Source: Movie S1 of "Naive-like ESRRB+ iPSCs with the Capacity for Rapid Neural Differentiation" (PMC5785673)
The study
The authors convert conventional ("primed") human induced pluripotent stem cells to a naive-like state, using doxycycline-inducible expression of six transcription factors and a modified culture medium. They then compare how primed and naive-like cells differentiate, including into neural cells.

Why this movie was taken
Naive-like cells were turned into neural stem/progenitor cells, grown as neurospheres through embryoid body formation; for the differentiation assay, secondary neurospheres were plated and left to differentiate for 10 days. The movie is calcium imaging of cultured cells from the naive-like line that the authors identify as astrocytes by marker staining, done as a functional check. Single panel, green fluorescence on black; green is presumably a calcium indicator (brighter when calcium rises), but the indicator is not named in the available text. The parental line (201B7 or WD39), exact culture age, any added stimulus, frame interval and scale are not given, and no clock or scale bar is visible in the frames supplied.

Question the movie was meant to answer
Does the calcium signal in these cells change over time, and if so, in which cells, when and how?

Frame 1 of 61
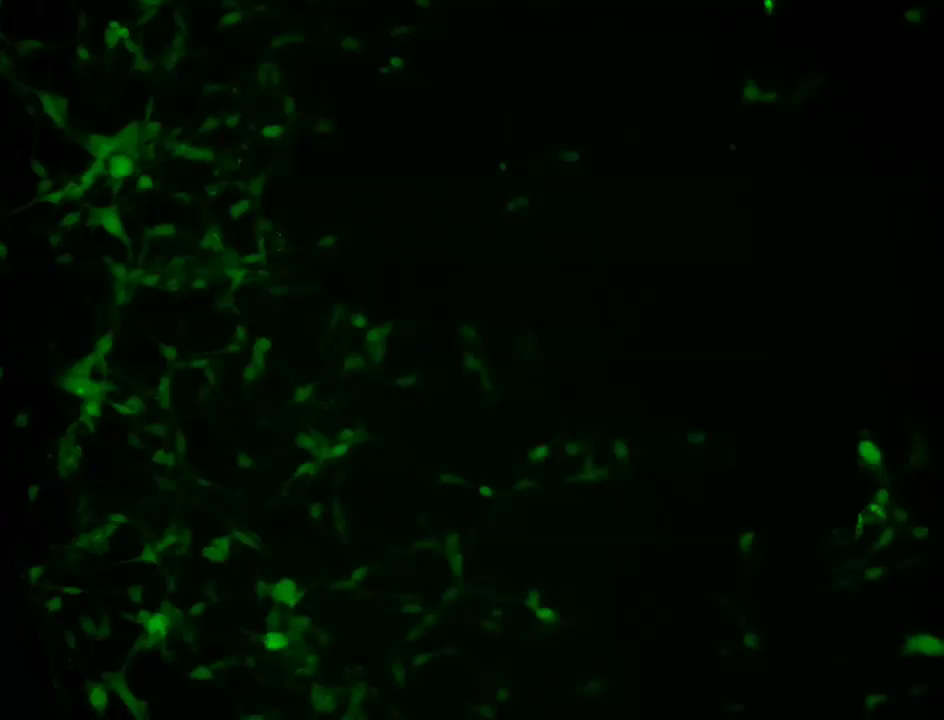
These cells descend from naive-like human iPSCs that passed through embryoid bodies and neurospheres before being plated to differentiate, and the authors identify them as astrocytes by marker staining. The culture is dense and branching on one side and thins to scattered single cells on the other, probably reflecting outgrowth from a plated sphere, though uneven seeding would look similar. Many cells have flat or elongated bodies with short processes that touch neighbours, while others are compact and rounded, so shape alone does not establish that every cell is an astrocyte.

Astrocytes lack large action potentials and signal largely through calcium. In other preparations, transmitters such as ATP or glutamate activate Gq-coupled receptors, IP3 opens channels in the ER, and calcium floods the cytosol for seconds before SERCA and plasma-membrane pumps clear it. Gap junctions and released ATP can carry the signal to neighbours. The movie asks whether these cells have such working machinery.

At this moment most cells glow dimly and a few are much brighter. A bright cell could hold more calcium, but could equally be thicker, more heavily loaded with indicator or dying. One frame therefore gives a baseline; only a rise and fall within the same cell would show signalling.

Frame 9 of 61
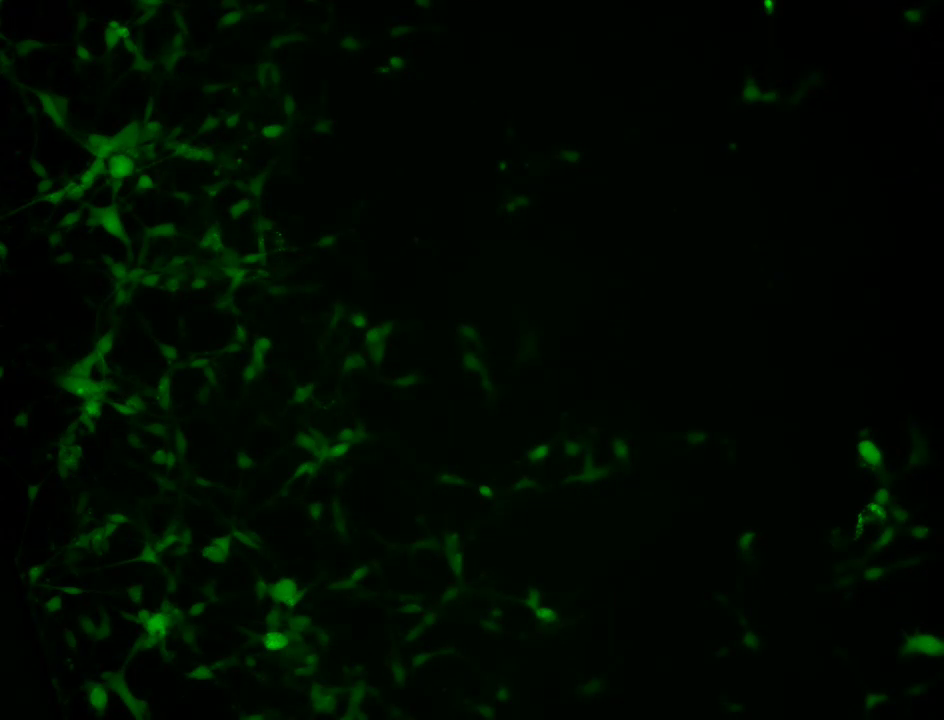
The cells remain at rest: over these nine frames no cell body shows a clear rise and fall, and no brightening passes between neighbours. The brightest cells, in the dense clusters and among the scattered cells, stay bright, so they were not caught at the peak of a brief transient. Thickness, heavy indicator loading or sustained high calcium remain possible. Resting astrocytes in other preparations hold cytosolic calcium low as pumps balance leak, and spontaneous events can be many seconds apart, so with an unknown frame interval this silence does not show that the machinery is missing.

Thin processes between cell bodies become easier to see, which is probably video compression resolving faint detail, since they emerge gradually across the whole culture rather than from one active cell. They do correct my earlier description of short processes: some are long and fine, and appear to link separated cells, although visible contact does not prove coupling through gap junctions.

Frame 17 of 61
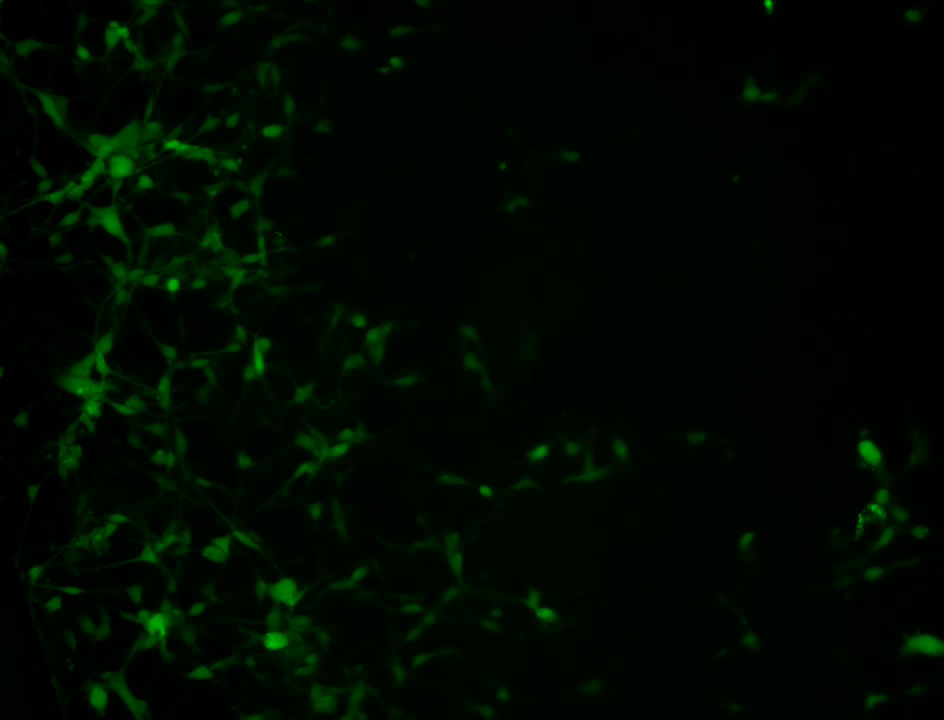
The first cells have begun to signal, three to four frames after the fluid above them appears to move. Two loose specks in the sparse zone, which had hardly moved, shift together between frames 12 and 13 and keep drifting, while the attached cells stay in place. At frame 16 calcium starts to rise in several well-separated cells at once: a compact cell in a row of similar cells, an elongated cell beside the upper cluster, one beside the middle cluster and one well away from both. By frame 17 these reach about two to three times their resting signal, and a small cell beside the upper cluster has joined. Their immediate neighbours mostly stay dim and the constantly bright cells do not change, so this is not a field-wide shift in illumination or focus.

The shared onset in separated cells, without a front crossing between them, argues against a contact-to-contact wave. A solution added to the dish would explain both the moving specks and the response, chemically or by mechanical disturbance, but the movie names no stimulus. Release from the ER is probable in astrocytes, but entry through membrane channels, including in any neurons present, would look the same. No fall has been seen yet, so recovery is untested.

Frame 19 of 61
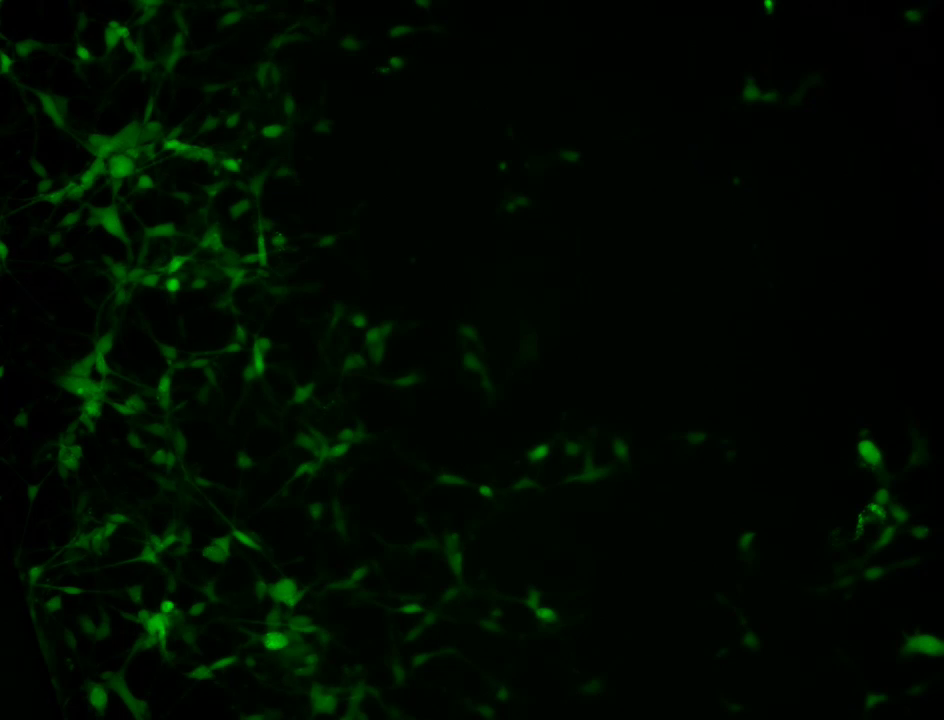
More cells in the dense region are joining the response, so the calcium rise is now a population event rather than a few isolated firings: about a quarter of the cell bodies are now above rest. An elongated cell with a long fine process brightens, and a small cell beside the upper cluster, already rising, climbs further. One frame later several compact cells follow abruptly, including one against the lower cluster, which more than triples its signal, and one at the culture's edge.

The responders are scattered among dim neighbours and no front links them, which strengthens the case for a shared trigger, such as an agonist arriving with the fluid movement, reaching cells of unequal sensitivity. Independent spontaneous activity becomes less likely but is not excluded. Most sparse cells away from the dense region stay unchanged, but a slender one in the farthest group has begun a small rise, so distance from the dense region does not prevent a response.

The strongest earlier responders remain bright, so calcium clearance is still unseen. Some responders are slender and bipolar, so neurons or progenitors may be among them.

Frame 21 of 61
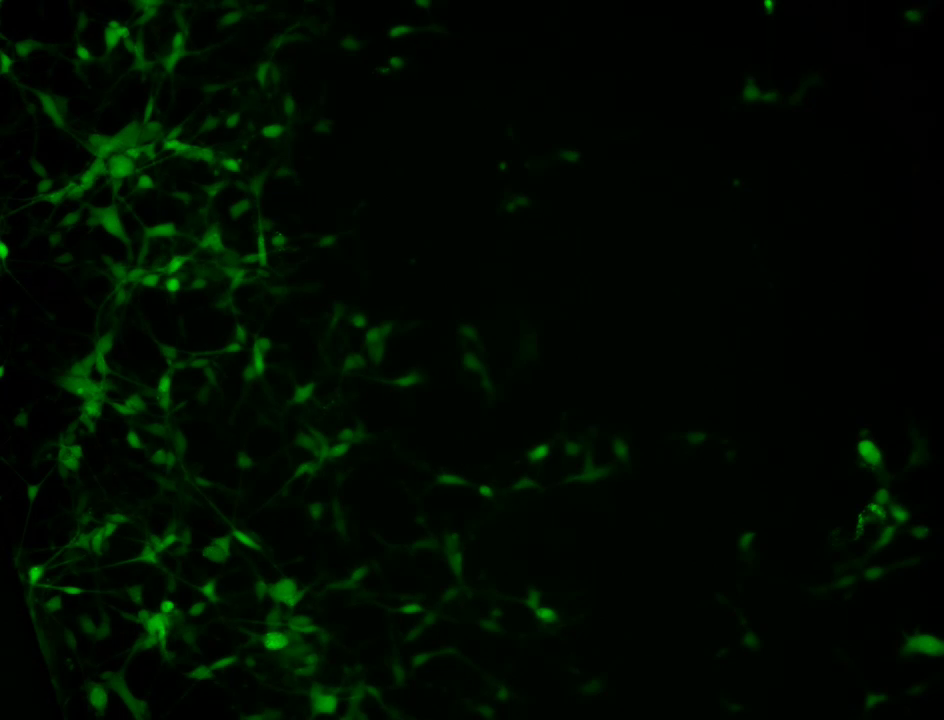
Recruitment continues across the dense region as more cells raise calcium, bringing about two in five above rest, while earlier responders stay bright. A cell at the culture's edge and the cell where several long processes converge brighten over two successive frames. A small cell near the lower cluster and others near the top are also clearly brighter by the end. These stepped rises suggest calcium building up in the cytosol, probably from ER release, possibly with entry from outside.

The edge cell's long fine process becomes visible as its body brightens, so the rise probably extends along the process. The convergence cell offers a natural test of spread. A slender cell on one of its processes and the small cell above it, apparently joined by a thread, rise with it almost in step, while other cells its processes reach change much less. Transmission along the processes is therefore possible but unproven, because cells with no visible link rise over the same frames.

Staggered onsets still fit a shared trigger met with unequal sensitivity. Most sparse cells remain quiet, but the slender one in the farthest group has now nearly doubled its signal and a neighbour has joined it. No clear recovery is visible.

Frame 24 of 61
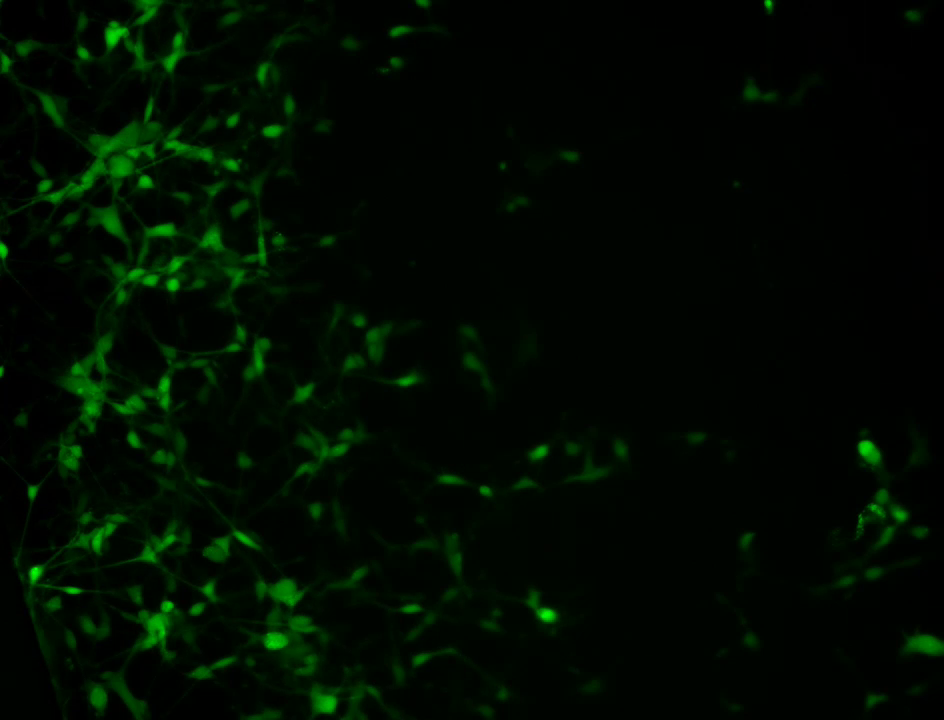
Calcium is still rising across the culture at nearly the pace of the preceding frames: about a third of the cell bodies gain clearly in these three frames, and more than half now stand above rest. The strongest new rise is in a compact cell at the outer margin of the dense region, already fairly bright, which roughly doubles. A tapered cell farther up that margin, cells in the compact row and many near the upper cluster also brighten. Bright cells that do not respond stay level, so the change is not merely a sharper image.

The new responders lie among unchanged cells in no spatial order, so the pattern still fits independent thresholds to a common trigger better than a travelling wave. Sparse cells take part too: the slender cell in the farthest group reaches about two and a half times rest, a large bright cell above it gains about a quarter more, and an isolated cell has started to climb.

The convergence cell is still rising, while the earliest responder beside the middle cluster is already slightly dimmer than at its peak. In most cells release or entry still exceeds clearance, but in that one the pumps may have begun to win.

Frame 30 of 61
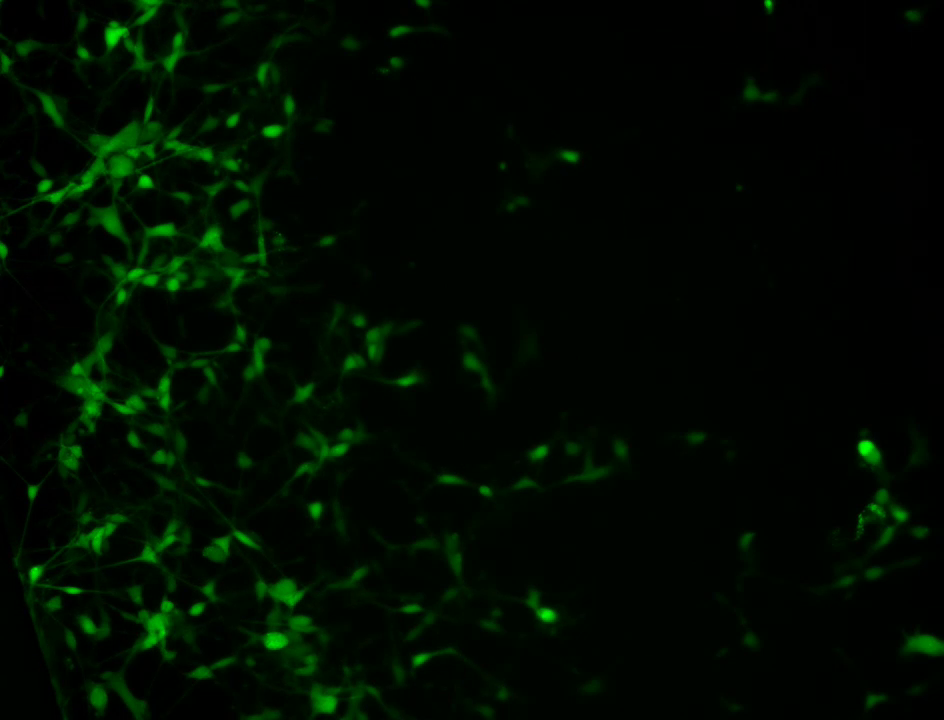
The calcium response reaches its population peak in this interval, at about frame 27, because late cells are still rising while the earliest have begun to recover. Recruitment drops to about a third of its former pace but does not stop. The clearest late joiner is a compact cell standing somewhat apart from its neighbours in the dense region, which climbs gradually to about two and a half times rest. Its neighbours change much less, so each cell probably crosses its own release threshold rather than receiving a passing wave.

An isolated cell in the sparse zone rises to about three times rest, one of the largest late responses, so contact with a dense network is not required. Farther out, the large bright cell brightens at one end until the image reaches its ceiling there, so its true rise may be larger.

Clearance is now visible. The early responder beside the middle cluster has lost about two thirds of its rise, and the small cell on the lower cluster and several others are dimmer, while the convergence cell has slipped only slightly. Late joiners rise more slowly than early ones, as expected if weakly stimulated cells take longer to reach threshold.

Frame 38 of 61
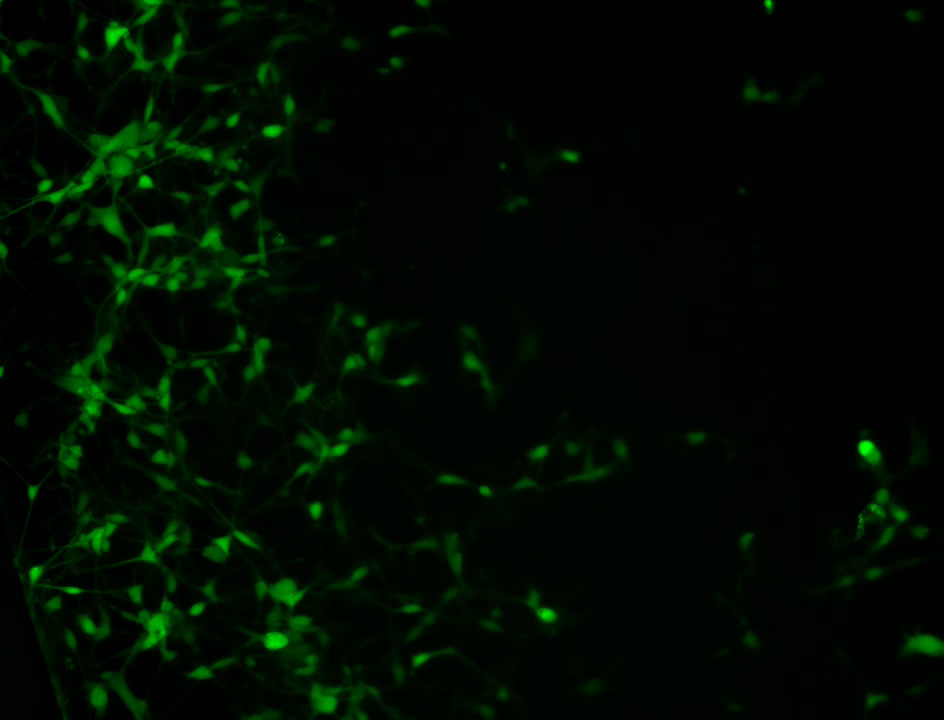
The calcium response tips from growth to decline: over these eight frames about twice as many cells lose signal as gain it, so the summed response starts to fall. The compact cell in the row, among the first to fire, drops from about 2.8 to 2.3 times rest, and the small cell on the lower cluster falls further. The convergence cell slips slightly, and the late compact cell that stands apart tops out and then barely declines. Several slow cells, including one near the lower cluster, are still climbing, so recruitment has thinned but not ended. Some sparse cells along the margin also rise further.

The decline is gradual, unlike the abrupt onset, and differs from cell to cell. Bright cells that never responded stay level, so bleaching is unlikely and pumps lowering calcium is the better reading. In cultured human astrocytes given ATP, ER release produces the first peak and the sustained phase needs calcium entry with store-operated properties [PMC5601250]. A similar combination would give this slow fall, although the source is not shown here and a slow indicator would stretch it.

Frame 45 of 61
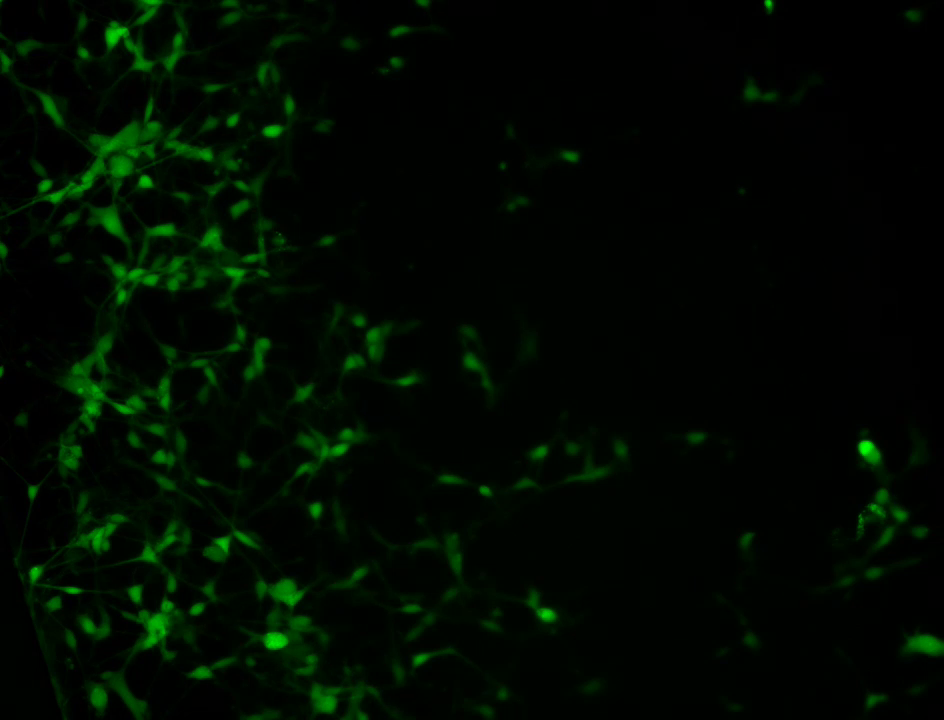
Calcium is now being cleared across the culture: about a quarter of the cell bodies dim clearly over these seven frames and only a handful still rise. The small cell beside the upper cluster falls from about 3.3 to 2.6 times rest, the compact cell in the row from 2.3 to 1.9, and the convergence cell more gently. The late compact cell also slips, and a few late cells, including one just above the lower cluster, are still climbing.

The small cell on the lower cluster behaves differently. After losing more than half of its first rise, it brightens again from about frame 40, reaching about 2.6 times rest, well below its first peak. This looks like a second release, perhaps after its stores refilled, but a single cell does not establish oscillation. A cell brightening beside it makes a local signal or optical overlap possible as well.

Recovery without a population-wide second round fits one stimulus, brief or fading, better than ongoing spontaneous activity. Recovery also separates these responders from cells that are dying and simply losing calcium control.

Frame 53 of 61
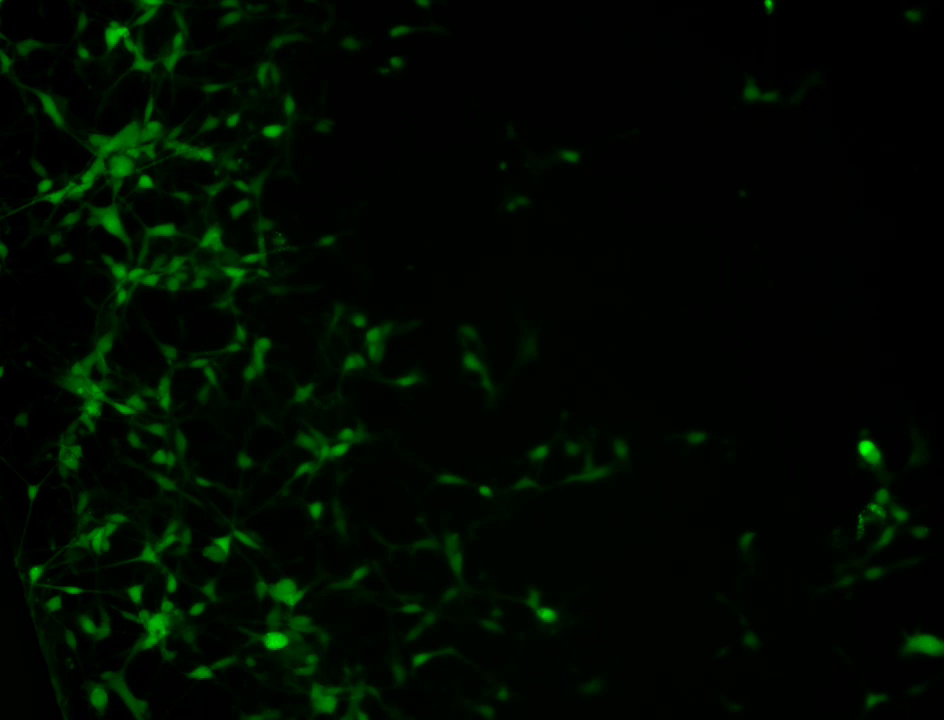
The responders continue to lose calcium signal: about a quarter of the cell bodies dim clearly over these eight frames, almost none rise, and about a third of all responders have now lost more than half of their increase. The compact cell in the row falls to about 1.5 times rest and the small cell beside the upper cluster to about 1.9. The small cell on the lower cluster comes down from its second rise. The late compact cell barely changes, and one cell just above the lower cluster is still climbing.

Bleaching would dim responders and non-responders alike, but bright cells that never responded keep their level, so clearance by SERCA and membrane pumps is the better explanation. Cells that fired earliest have recovered furthest, and this holds even when cells are compared at the same number of frames after onset, so elapsed time alone does not account for it. Fast, early cells may rely more on a brief release from stores, and slow, late ones more on lasting entry. The movie cannot test this; removing external calcium would. The response shows that many cells can both raise and lower calcium, but does not by itself identify them as astrocytes.

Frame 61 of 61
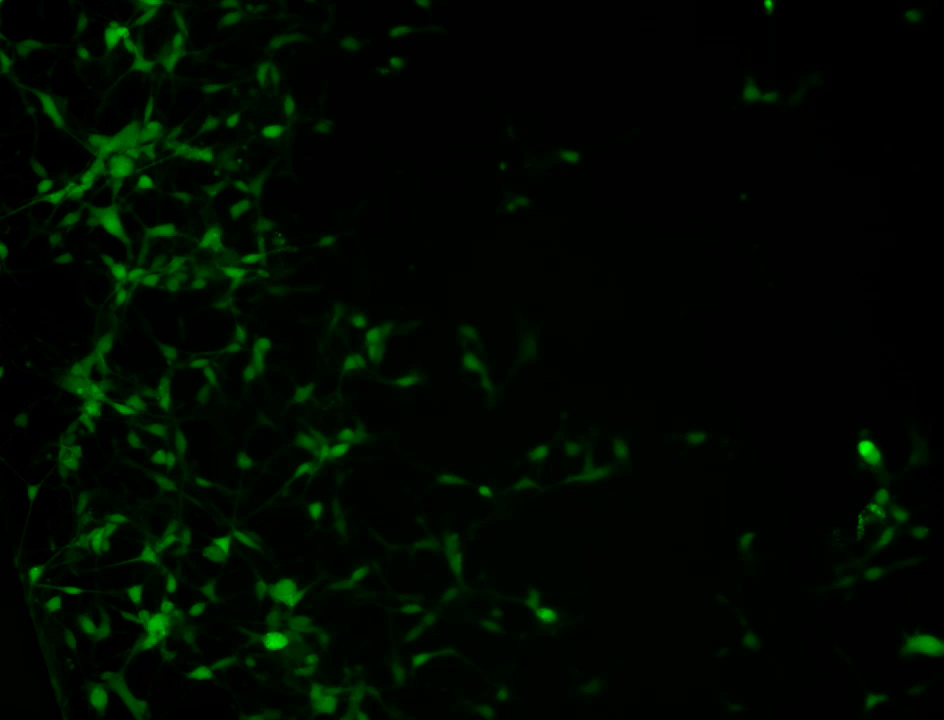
Calcium continues to drift down to the end of the movie, but recovery is unfinished: by the last frames nearly half of the responders have lost more than half of their rise, and the rest hold more of it. The compact cell in the row is down to about 1.3 times rest and the small cell beside the upper cluster to about 1.5, while the convergence cell keeps about 1.8 and the late compact cell about 2.0. No clear new responder appears.

The movie therefore answers its question. Calcium rises cell by cell in about three fifths of the cell bodies, starting at frame 16, soon after loose particles in the medium moved together. It peaks as a population near frame 27 and then falls slowly, with early cells recovering furthest. Onset follows no spatial order, which fits a shared trigger met with unequal sensitivity, probably something added to the dish, though no stimulus is documented. One cell on the lower cluster rose a second time, but general oscillation and cell-to-cell spread are not shown. The cells can mobilise calcium and begin to restore it. Neurons and progenitors can do the same, so astrocyte identity still rests on the marker staining.

